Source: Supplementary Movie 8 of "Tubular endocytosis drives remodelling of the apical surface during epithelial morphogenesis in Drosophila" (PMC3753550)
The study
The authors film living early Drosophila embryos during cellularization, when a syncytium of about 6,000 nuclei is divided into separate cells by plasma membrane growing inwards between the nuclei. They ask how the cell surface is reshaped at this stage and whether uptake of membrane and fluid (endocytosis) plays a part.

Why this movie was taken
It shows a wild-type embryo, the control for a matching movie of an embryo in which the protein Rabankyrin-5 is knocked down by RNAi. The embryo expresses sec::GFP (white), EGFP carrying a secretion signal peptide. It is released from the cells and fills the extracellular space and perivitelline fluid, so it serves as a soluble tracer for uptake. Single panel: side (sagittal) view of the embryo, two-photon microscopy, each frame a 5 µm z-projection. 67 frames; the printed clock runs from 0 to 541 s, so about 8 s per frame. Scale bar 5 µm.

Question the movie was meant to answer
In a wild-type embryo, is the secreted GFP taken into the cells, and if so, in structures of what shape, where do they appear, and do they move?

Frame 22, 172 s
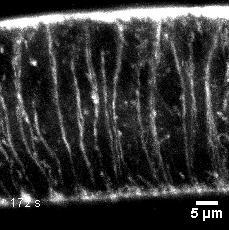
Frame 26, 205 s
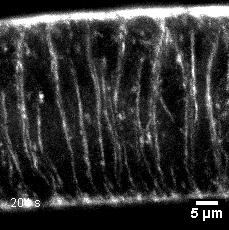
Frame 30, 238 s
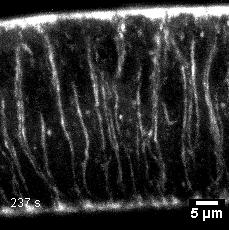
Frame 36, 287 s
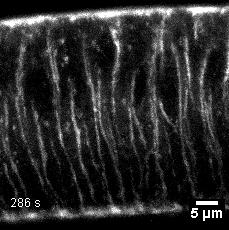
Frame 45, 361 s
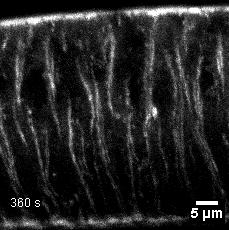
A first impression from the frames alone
A transverse tracer strand below the nucleus collapses into one compact body within about 8 s. Seen: a strand spanning about 8 µm between clefts at 287 s kinks, becomes a short thick rod by 311 s, and is a compact bright body of about 1.5 µm by 320 s, more than 2 µm from the cleft its upper end had joined. Local tracer stays nearly constant while peak brightness rises. Inference: a tubule drawn from lateral membrane rounds up around its fluid, so large carriers could form deep at the lateral surface and not only apically. The background does not predict this site or this conversion. Scission is not resolved, and the 5 µm projection could hide a tether.

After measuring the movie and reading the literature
A deep fluid-filled strand becomes a compact droplet
In one event in one normal fly embryo, a thin fluid-filled strand about 23 micrometres below the surface, beneath a nucleus, was replaced within about 8 seconds by a compact bright body, which looks like the tubule-to-vacuole change the authors describe near the cell top, seen at a deeper site.

The claim rests on one complete event in one embryo, and the tests that would settle it (thin-slice volume, membrane marker, bleaching of the cleft) cannot be run on this file.

Cellularizing fly embryos take up fluid through membrane tubules that become vacuoles. The paper describes this near the cell top, 'apical and subapical'. The question is whether a strand far below the surface does the same.

The observation holds. A strand lies obliquely beneath a nucleus, about 23.5 µm below the centre of the bright surface band. At 287 s it is 7.0 µm long; from 295 to 311 s a thicker rod of about 5 µm; at 320 s there is instead a compact body, 2.0 x 1.3 µm at half-peak. The tissue shows no focus or stage jump in that interval, and the body persists for about 25 frames.

The history is messier than the reader says. Tracer in the traced band is 9.2-11.0k before and 9.6-10.2k after, but it ranged from 3.3k to 9.4k in the strand earlier and the body is partly saturated, so this is weak evidence of conservation. The strand did not shorten steadily. At frames 30-31 it kinked and brightened, then faded and returned with no body, so 1 of 2 such episodes gave a body. A thin vertical line meets the body at frames 41-43. The body then lies against the left cleft at frames 43-51, looks diffuse, reappears, and almost vanishes by frame 66. 'More than 2 µm from the cleft' is true between centres; the visible gap is about half that.

The best reading is one compartment, a tubule rounding up around its fluid (about 0.65). Shared position and timing support it. The Rabankyrin-5 RNAi movie shows two rod-to-sphere changes, but at apical to mid depth. The source plots this itself: Fig. 2c-f shows a tube becoming a vacuole, and the Discussion says tubules 'bud as a whole'. The conversion is already known.

What remains is the site, seen once. Supplementary Fig. S4 covers this movie only to 235 s and says wild-type tubules were never seen past the base of the nuclei; Rab5 tracking counted only tracks starting within 5 µm of the surface. Eight searches found no such deep case. Lateral origin is inferred only from the strand meeting a cleft in a 5 µm projection. An apical tubule beside the cleft, a folded cell edge, or a vesicle entering the slab are not excluded. Scission and mechanism are untested. This is a new case of a known kind.

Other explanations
1. Unrelated vesicle enters the slab as the strand leaves it: about 0.15. For: projection hides depth; strand tracer fluctuates (3.3k at f33) and the body dims at f48-49. Against: long-lived bright compact deep bodies are few (three main tracks: about f4-14, f24-26, f40-64, plus short detections), so same place and same interval would be a coincidence (inference); no tissue-wide focus jump. 2. Tilted edge of a neighbouring cell or cleft fold, with fluid pooled at its tip: about 0.15. For: the vertical line below the body, the body against the cleft at f43-51, and a bright-tipped cleft end elsewhere at f17-20. Against: the strand kinks and lies oblique across the cell, and body and line look separate at f40. 3. Origin rival, not exclusive of the shape change: an apical tubule running down beside the cleft, or a descending endosome that stretched and rounded again. Given one compartment, about 0.6. For: the paper's carriers descend about 15 µm; the body has a tail at f52. Against: no descending bright body detected at this site before f40. 4. Display, compression or saturation artefact: below 0.03; the body persists about 25 frames.

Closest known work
Nearest: PMC3753550 (source, opened): same tracer and stage, tubule-to-single-vacuole change and whole-tubule budding; differs in site (apical/subapical) and depth. What is left as new is the sub-nuclear site, in one event. PMC514490 (opened, keyword passages): Rabankyrin-5 promotes macropinosomes and, in MDCK cells, apical but not basolateral fluid uptake; no tubule collapse at a lateral site in those passages. PMC10445802 (opened, keyword passages): tubulating Rab39 compartments at the TGN in syncytial embryos, not a fluid-filled lateral tubule rounding up. PMC8203412 (abstract only): macrophage premacropinosomes become Rab10 tubules, the reverse direction. PMC4359736 (abstract only): dynamin-dependent endocytosis at syncytial furrows. Eight searches returned no report of a sub-nuclear lateral tubule converting; the furrow-canal tubule papers cited by the source were not opened.

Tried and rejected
Focus or stage jump at 39 to 40 (correlation at the mean); duplicated frames; threshold components for mass (merge with clefts at f26, f34-36, f43), replaced by hand-traced bands; an automatic cleft-tracked box (cleft finder slipped at several frames, including f23, 26-27, 39, 55-57); a low-threshold blob detector (too many noise peaks), replaced by a stricter one. Movie 9 mass at f14-15 is unusable: the region merges with clefts and saturates.

